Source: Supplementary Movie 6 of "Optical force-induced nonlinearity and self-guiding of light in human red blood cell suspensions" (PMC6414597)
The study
The authors suspend human red blood cells from anonymous donors in isotonic, hypotonic or hypertonic buffer, send a laser beam through the suspensions, and use optical tweezers to examine optical forces on the cells.

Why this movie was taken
It is one of three matching movies (5-7: isotonic, hypotonic, hypertonic) taken under the same trapping conditions. By file order and list this is the hypotonic one, in low-salt buffer (NaCl 4.0 mg/mL, against 8.2 in isotonic), where cells are known to be swollen and balloon-like; no label in the frames confirms this. A droplet of suspension lies between slide and cover slip, viewed by CCD camera through a 100x oil objective (NA 1.3). The trapping laser is 960 nm, 100 mW. Single greyscale panel, no fluorescent marker; the dashed green circle is drawn on to mark the beam position. Frame interval, scale and the moment the laser is switched on are not given.

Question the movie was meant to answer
Do cells in hypotonic buffer move in relation to the laser beam, and if so, which cells, in what direction and how fast?

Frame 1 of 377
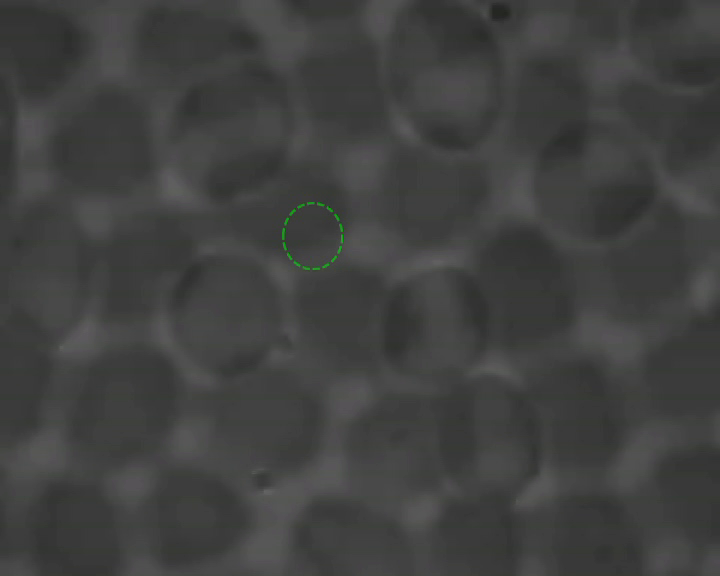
These are human red cells, each a bag of haemoglobin without a nucleus, enclosed by a membrane on an elastic spectrin skeleton. A little membrane-bound myosin helps set their shape in other work [PMC7274484], but they cannot crawl, so any travel must come from thermal jostling, flow, settling, or a force from the light. In low-salt buffer, water enters through aquaporins until the osmotic difference is relieved; the biconcave disc fills out toward a sphere and its haemoglobin is diluted. If NaCl is the main solute here, this buffer is near the strength that lyses about half of normal cells [PMC12920795]. Dilution lowers the cell's refractive index [PMC11011345], though it still exceeds the buffer's, so a focused beam should draw cells toward its brightest region, probably with less pull per unit volume than on normal cells. At 960 nm haemoglobin absorbs weakly, but some heating is possible.

The cells are crowded, many nearly touching, and lie at more than one depth: crisp-rimmed cells partly overlap blurred, uniformly dark ones. Most are rounded or oval without an obvious pale centre, which fits swelling, although defocus could also hide a dimple. The paired dark patches within several sharp cells may mean that some retain folds or a residual concavity. The marked beam site covers part of a blurred cell and its margin, with no sharply focused cell centred there. One frame cannot show whether the laser is on or whether any cell is already being pulled.

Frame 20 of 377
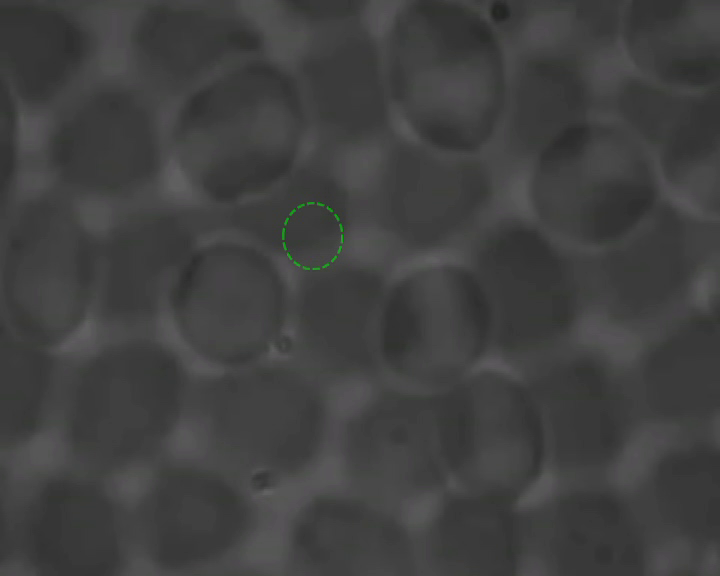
Two free cells nearest the beam may be starting to respond, but their displacement is still small. The cell on the lower left of the beam site moves about a tenth of its diameter, obliquely toward it and mainly in the second half of the interval; the sharp-rimmed cell on the upper left shifts slightly sideways toward the beam and may be tilting. The sharp cells farther away hardly shift, so bulk flow carrying the whole suspension is unlikely. The blurred cells also hold their packing, probably because they are settled at another depth or held by the glass and their neighbours, so they say less about flow. The small dark specks give no help here: they are dirt in the imaging path, not particles in the sample.

An optical gradient force on haemoglobin-filled cells would fit these directions, but thermal jostling or local flow could produce such small shifts too. No sharp cell has reached the beam. The rims look crisper, so slight refocusing or image compression, rather than further swelling, probably explains the clearer outlines.

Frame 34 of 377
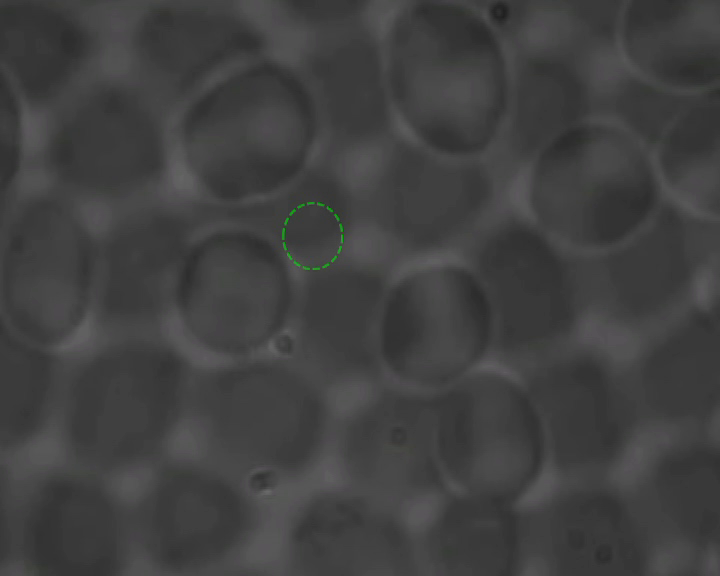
The two nearest sharp-rimmed cells keep drifting in the directions noted before, which makes directed pull more likely than thermal jostling, though each covers only about a tenth of its diameter or less. The lower-left cell advances obliquely toward the beam, while the upper-left cell slides steadily sideways, only partly toward it. Because the two head in different directions, one shared current is a poor explanation, but local flow near the beam cannot be excluded, as nothing free in the buffer traces it.

The sharp cell on the lower right of the beam and those farther out barely move, so any pull is short-ranged. A gradient force needs light passing through the haemoglobin-filled cell; the two moving cells lie nearest the spot and probably catch its edge, or the wider cone above or below focus. Viscous drag, close neighbours and nearby glass would keep them slow.

The blurred cells keep their packing. Internal shading evens out in several sharp cells, so slight refocusing explains this better than swelling or tilt of the upper-left cell alone. No sharp cell is captured.

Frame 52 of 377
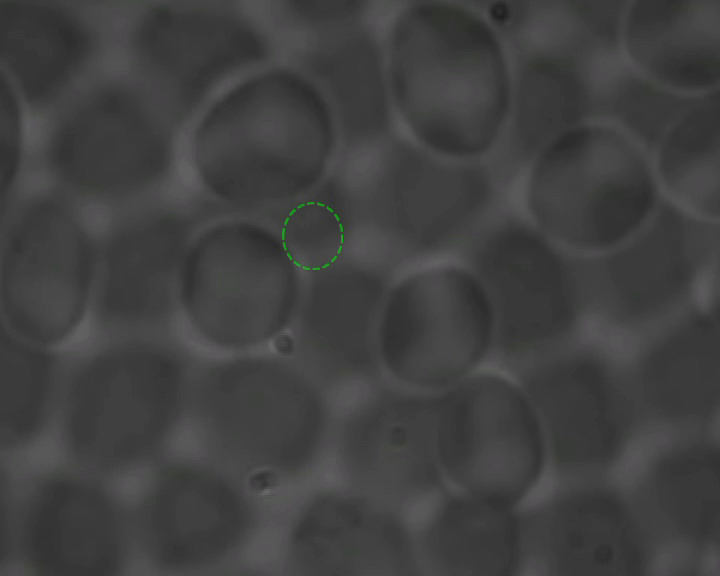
The two nearest swollen cells are still being drawn in, converging on the beam from different directions, which strengthens the case for an optical gradient force over a shared current. The lower-left cell creeps obliquely inward until its rim reaches the edge of the marked spot. The upper-left cell travels farther, about a tenth of its diameter, still mostly sideways but now also toward the beam; the gap between the two cells narrows.

The upper-left cell moves fastest at the end of the interval. Inertia is negligible for a red cell in buffer, so its speed follows force against drag; the speeding up probably means that more of its haemoglobin is entering the steep part of the light field, or that drag from the glass has eased. Its beam-facing margin blurs as it moves, perhaps because that side is tilting out of focus.

The blurred cells stay put, and more distant sharp cells barely shift. Neither cell is centred in the trap yet.

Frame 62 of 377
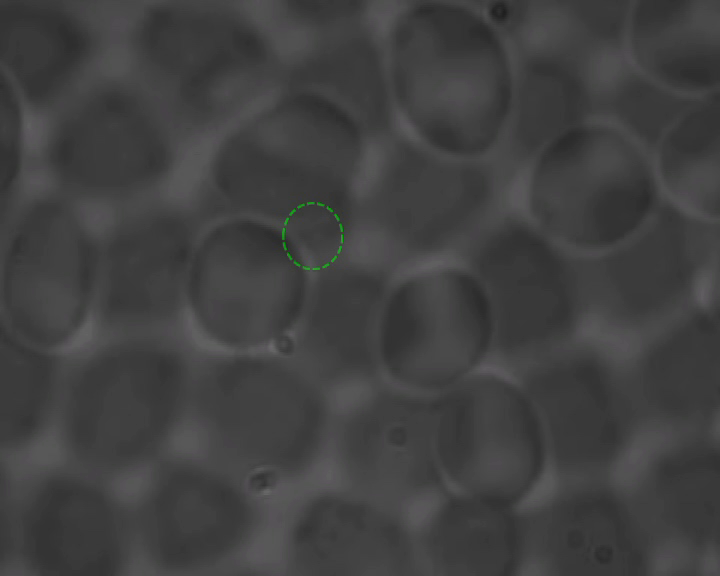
The upper-left cell is now being pulled in quickly, as expected when a swollen red cell's haemoglobin enters the steep part of the light field. It covers roughly a fifth of its diameter, farther than its previous advance in little more than half as many frames, so its pace has nearly tripled; the pace stays about even through this interval while its path turns more directly toward the beam. Its beam-side margin fades into the marked spot while the opposite rim stays traceable, and its internal shading swings oblique. The cell is probably tilting as the trap draws its near edge to another depth; stretching of the soft membrane is a weaker alternative.

The lower-left cell creeps on by less than a tenth of its diameter, and its rim now crosses into the spot, so the two cells may soon compete for it.

A few distant free cells shift slightly in one shared sideways direction, so weak drift may add to the motion, but it is too small to explain the upper-left cell's surge. The lower-right sharp cell and the blurred layer stay put.

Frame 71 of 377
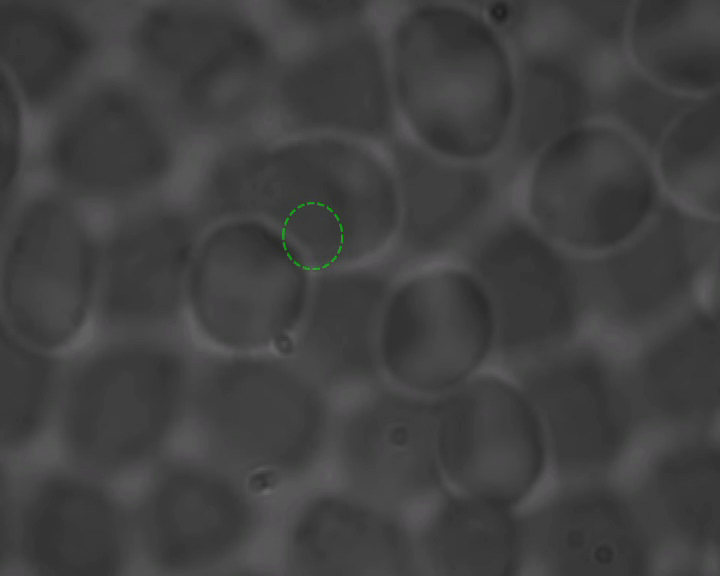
The upper-left swollen cell has been pulled over the beam, the first clear capture here. Its body covers the marked spot after a jump of roughly two-fifths of its diameter, though its apparent centre still lies off to one side. Most of the jump comes early; then sideways motion slows while it continues toward the beam. That fits a gradient force weakening as haemoglobin fills the bright region more evenly, perhaps with added drag from neighbours.

The cell's outline nearly dissolves in transit and returns as a rounder, bright-edged rim, so it has probably tilted or changed depth; the new outline cannot be read as swelling. Its departure uncovers blurred cells of the other layer, confirming that it slid across them.

The lower-left cell barely advances, its edge still at the spot, probably because the captured cell now occupies the light or blocks its way. More distant free cells show only slight drift, far too small to explain the capture.

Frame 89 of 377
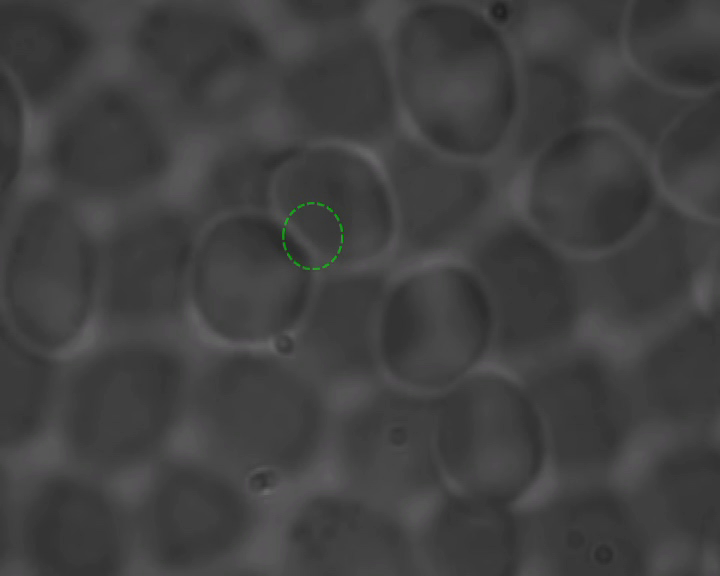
The captured cell has nearly stopped travelling and is changing orientation over the beam. Its trailing rim, missing on arrival, appears early in the interval, then sharpens and draws in toward the beam while the leading rim stays almost still, so a compact, nearly round outline closes. The cell is therefore probably still tilting or changing depth; osmotic swelling would not be expected to affect one cell alone this quickly. Models of optical trapping predict a torque that turns a disc-shaped red cell edge-on to the beam [PMC9867239], which would fit if this cell keeps some flattening.

Its centre still lies roughly a quarter to a third of a diameter from the beam, so the earlier "capture" is better called partial. The lower-left cell offers a likely reason: it creeps on by about a twentieth of its diameter, and its rim now lies inside the spot, apparently against the captured cell. Both haemoglobin-filled cells probably share the light and hinder each other's centring, although overlap at different depths could look like contact. Some distant sharp cells shift slightly the same way, so drift may account for part of this creep. The blurred layer holds its place.

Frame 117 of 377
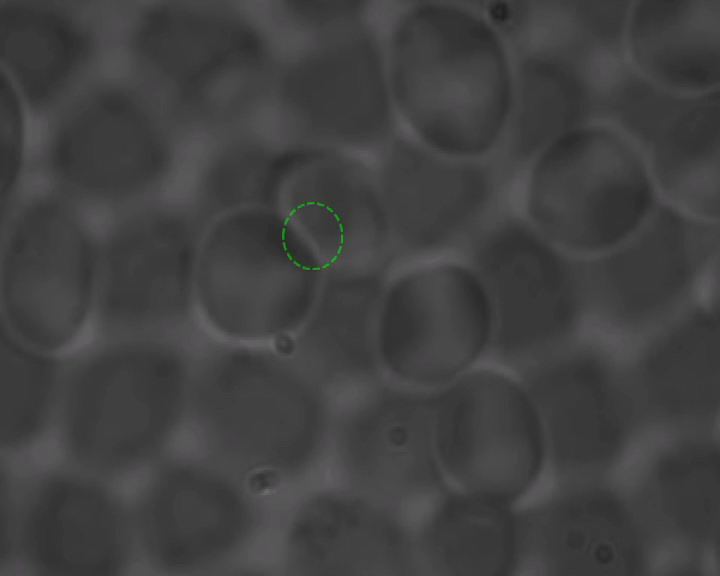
The two swollen cells now share the beam and appear to press against each other there, which is probably why neither centres. The lower-left cell creeps on by about a twentieth of its diameter, toward the beam and the captured cell. Its margin inside the spot hardly advances, and the boundary between them becomes a straighter, sharper line. A soft, spectrin-supported membrane would flatten this way under contact, although overlapping rims at different depths could look similar.

The captured cell has not settled: its far rim fades early in the interval and then stays faint, shifted inward, while the edge farthest from the beam also draws in slightly. The cell is probably tilting further, as the optical torque on a flattened cell would drive it to do, or being drawn to another depth; its smaller apparent width is not evidence of water loss.

The large sharp cell above and to the right shifts slightly toward the beam, but the far-left one edges away, so neither shared flow nor long-range pull is clear. The blurred layer holds still.

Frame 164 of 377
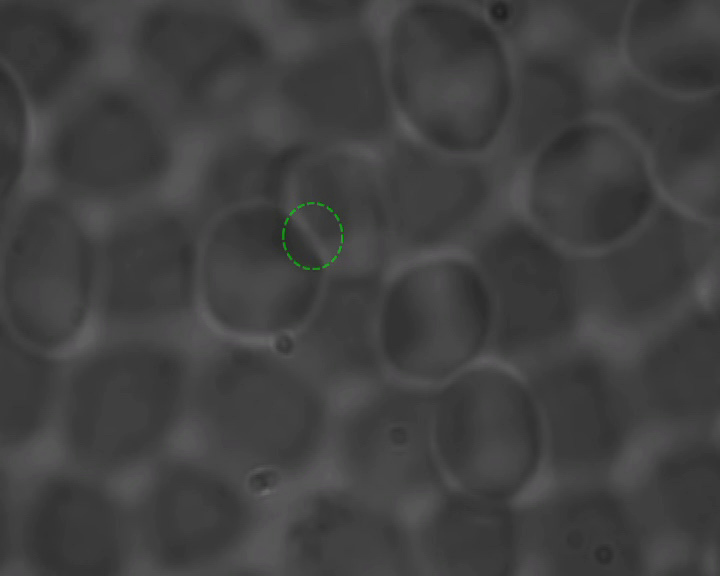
The two swollen cells remain in a near-standoff at the beam: the pull continues, but neither centres. The lower-left cell gains only about a twentieth of its diameter over this longer interval. Several free, sharp-rimmed cells well away from the beam shift by two or three hundredths of a diameter in one direction, so weak drift probably accounts for part of that advance. Its sideways component toward the beam is not shared by them and still fits an optical pull. The blurred layer does not follow the drift, as expected if those cells rest on the glass.

The straight boundary inside the spot persists and shifts slightly with the lower-left cell, while the captured cell's near rim draws back and its outline becomes boxier. The incoming cell may be pushing a soft neighbour aside, although further tilting could look the same. Neither cell ruptures or visibly loses haemoglobin, so the light exposure causes no obvious lysis.

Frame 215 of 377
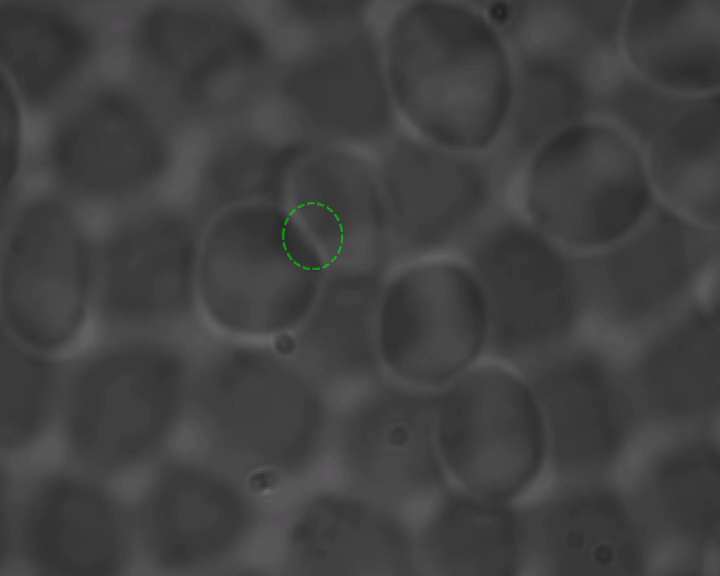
The pair of swollen cells at the beam has reached a near-stalemate. Over this long interval the lower-left cell stops gaining ground and, if anything, slips back by a few hundredths of its diameter, while the oblique boundary inside the spot stays in place and bends only slightly. Optical pull on the haemoglobin-filled cells is probably balanced by contact with each other and perhaps by friction at the glass, although the two rims may still be overlapping at different depths.

The free cells show only small, mixed movements. The cell at the far-left edge slips farther from the beam, several cells on the right shift slightly the same way, and the two touching cells on the lower right slide apart sideways in opposite directions. Weak drift plus thermal jostling explains this better than a long-range pull; no third cell is recruited. The blurred layer keeps its packing, and no cell visibly lyses.

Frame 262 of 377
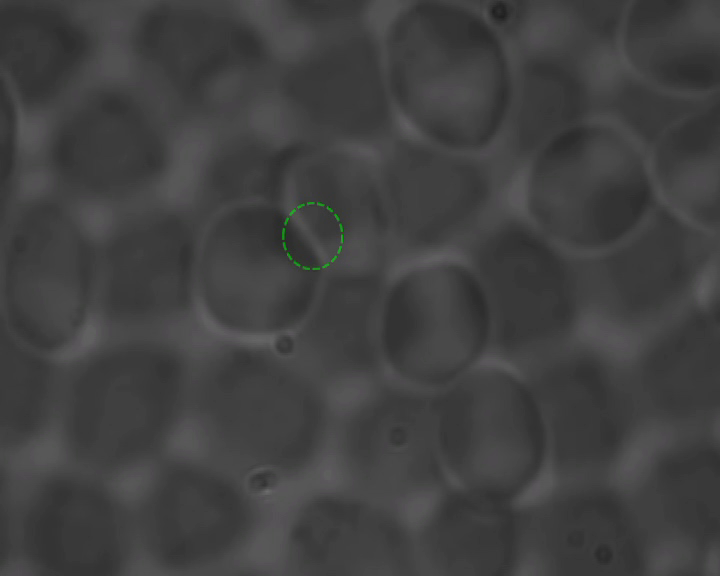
The two swollen cells at the beam hold their stalemate: the lower-left cell neither gains nor loses measurable ground, and the boundary inside the spot keeps its place and angle. This is the longest steady state so far, and it fits optical pull on both haemoglobin-filled cells being balanced by their mutual contact, with glass friction perhaps helping to hold them. Overlap at different depths is still possible.

The free cells show how short the trap's reach is. The sharp cell on the lower right of the beam, the nearest one not captured, shifts a few hundredths of its diameter away from the beam, mostly late in the interval. Cells on the far right and one on the left shift similarly in the same sideways direction, so weak drift probably moves them, although the cell cut off at the left edge goes the opposite way, so jostling must contribute too. The trapped pair does not share this shift, which suggests that they are being held. The blurred layer stays packed, and no cell lyses.

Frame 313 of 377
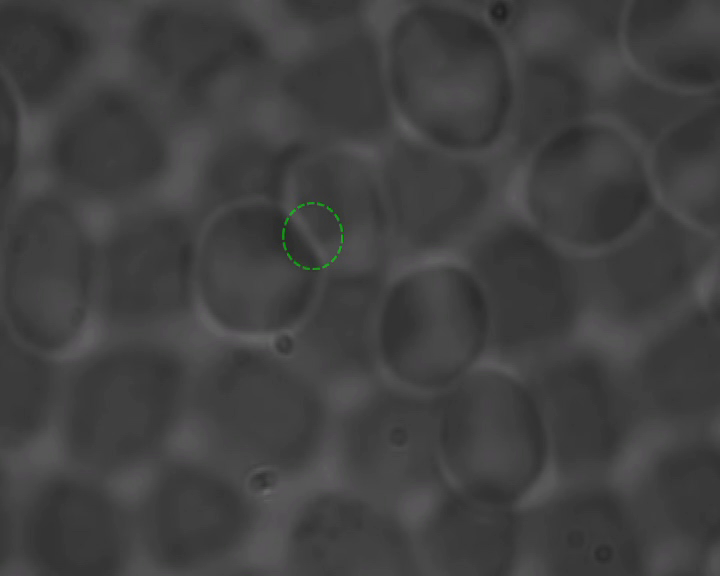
The two swollen cells stay locked at the beam: neither moves measurably, and the boundary between them keeps its place and slant. That persistence fits optical pull on both haemoglobin-filled cells being balanced by mutual contact, with adhesion or friction at the glass perhaps contributing, though rims overlapping at different depths remain possible.

The free cells still wander without converging on the light. The sharp cell on the lower right of the beam slips two or three hundredths of its diameter, mainly around the beam rather than toward or away from it, while the cell touching it shifts slightly the opposite way sideways. The large upper-right cell edges slightly downward, and the sharp cell on the far left does not move measurably. These mixed directions weaken the shared drift I favoured at frame 262 and fit thermal jostling among crowded cells better. The blurred layer keeps its packing, and no cell visibly lyses.

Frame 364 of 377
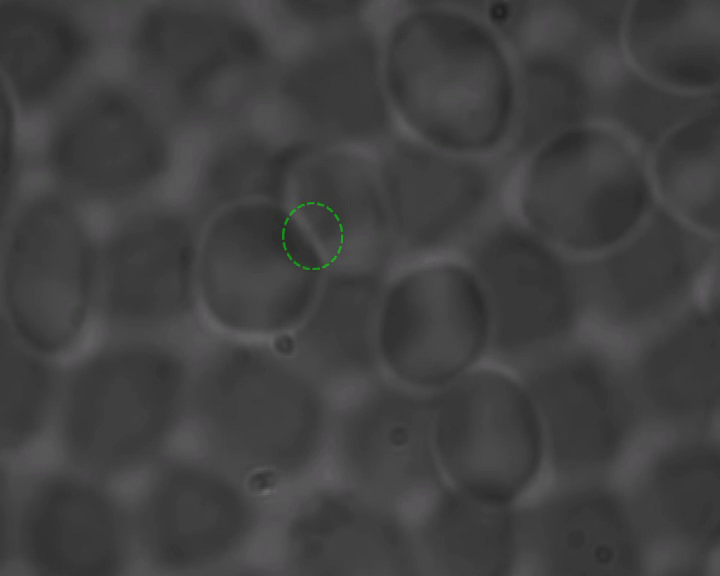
The standoff at the beam persists: the two swollen cells still share the spot, and the slanted boundary between them keeps its place. The lower-left cell may edge inward by one or two hundredths of its diameter, too little to say the balance of optical pull, contact and possible glass friction has broken.

Among the free cells, the lower of the touching pair on the lower right slides sideways by about a twentieth of its diameter, mostly after mid-interval, bringing it slightly nearer the beam. The round cell on the right and the large upper-right cell also shift a few hundredths, partly inward, while the cell cut off at the left edge slips farther away.

A very weak long-range pull or heat-driven flow could produce the inward shifts. However, some of these cells moved differently earlier and none speeds up, so thermal jostling with slight local flow remains likelier. The blurred layer stays packed, and no cell visibly lyses.

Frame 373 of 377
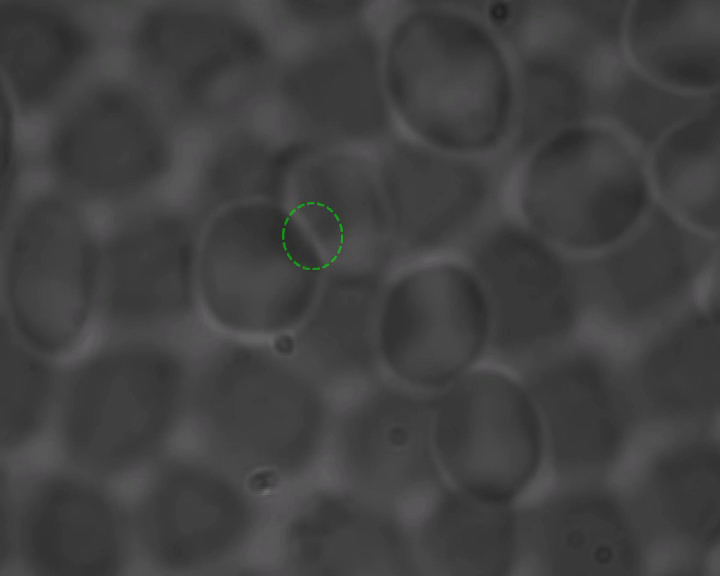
The standoff holds over this short interval: neither swollen cell at the beam moves measurably, and the slanted boundary between them keeps its place. The slight inward creep of the lower-left cell suggested at frame 364 does not clearly continue, so it was probably jostling around a balanced position. The captured cell's far and lower margins remain faint, with a slight change in shading below it that is too weak to read as a new tilt.

The free cells shift by no more than a hundredth or two of their diameter; the lower-right pair stays in contact, and none of them heads steadily for the light. The inward shifts seen at frame 364 therefore gain no support as a long-range pull. So far the trap has visibly drawn in only the two nearest sharp-rimmed cells, which fits a short-range gradient force on their haemoglobin, probably now opposed by mutual contact and perhaps glass friction. No cell visibly lyses.

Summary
Human red cells cannot crawl, so travel must come from an outside force, flow or thermal jostling. Their haemoglobin gives them a higher refractive index than the buffer, so a focused beam should draw them toward its brightest region. Two nearby sharp-rimmed cells began shifting toward the beam by about frame 20 and converged from different directions by frame 52. The upper-left cell then accelerated, covering about two-fifths of a diameter between frames 62 and 71, and overlay the beam while changing tilt or depth. The lower-left cell crept in by about half a diameter overall. By frame 117 the two cells shared the spot, divided by a straight boundary. From about frame 215 to 373 they hardly moved, probably because optical pull was balanced by mutual contact, perhaps with glass friction. Other sharp cells only wandered, the blurred layer kept its packing, and no cell visibly lysed.

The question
Yes, in part. The two nearest sharp-rimmed cells, and only those, moved toward the beam (frames 1, 52, 117). The upper-left cell travelled about one diameter, averaging 0.04–0.05 diameters per frame from 62 to 71 and fastest just after 62; each camera image fills four or five frames, so a finer peak cannot be read. The lower-left cell advanced about 0.005 per frame until frame 52, slowed, then stalled from about frame 215. Neither centred. Converging paths and acceleration near the beam favour an optical pull over shared flow, though weak drift contributed; the stationary specks are dirt in the imaging path and cannot rule flow out. Direction and cell identity are clear. Absolute speed cannot be given without scale or frame interval, and laser onset is unmarked. In the matching isotonic movie a cell already beside the spot is centred by about frame 60, and others join it by about frame 200. That would fit a weaker pull on swollen cells, but one movie each, with different starting positions, cannot establish it.

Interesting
1. The captured cell's outline dissolved, rounded and later looked narrow and boxy (frames 52, 117, 262). A full sphere would look the same at any tilt, so it may retain some flattening, meaning incomplete swelling; models predict that a trapped disc-shaped cell turns edge-on [PMC9867239]. Moderate confidence; neighbour pressure or defocus could contribute. Three-dimensional phase imaging during trapping would test this.

2. The straight boundary between the two cells persisted from frame 117 to 373. It may be a flattened membrane contact, even adhesion, or only rims overlapping at different depths. Low to moderate confidence. Focal stacks with a membrane dye, then switching the laser off to see whether the cells separate, would distinguish these.

3. The lower-right sharp cell began about 1.3 diameters from the beam, centre to centre, against about 1.0 for the upper-left one, yet was never drawn in, and the blurred cells at the beam stayed put. The pull may fall off steeply, or cells may differ in adhesion, depth or haemoglobin concentration. Moderate confidence in the difference, low in its cause. Moving the beam to each cell on passivated glass, with refractive index measured, would test it.

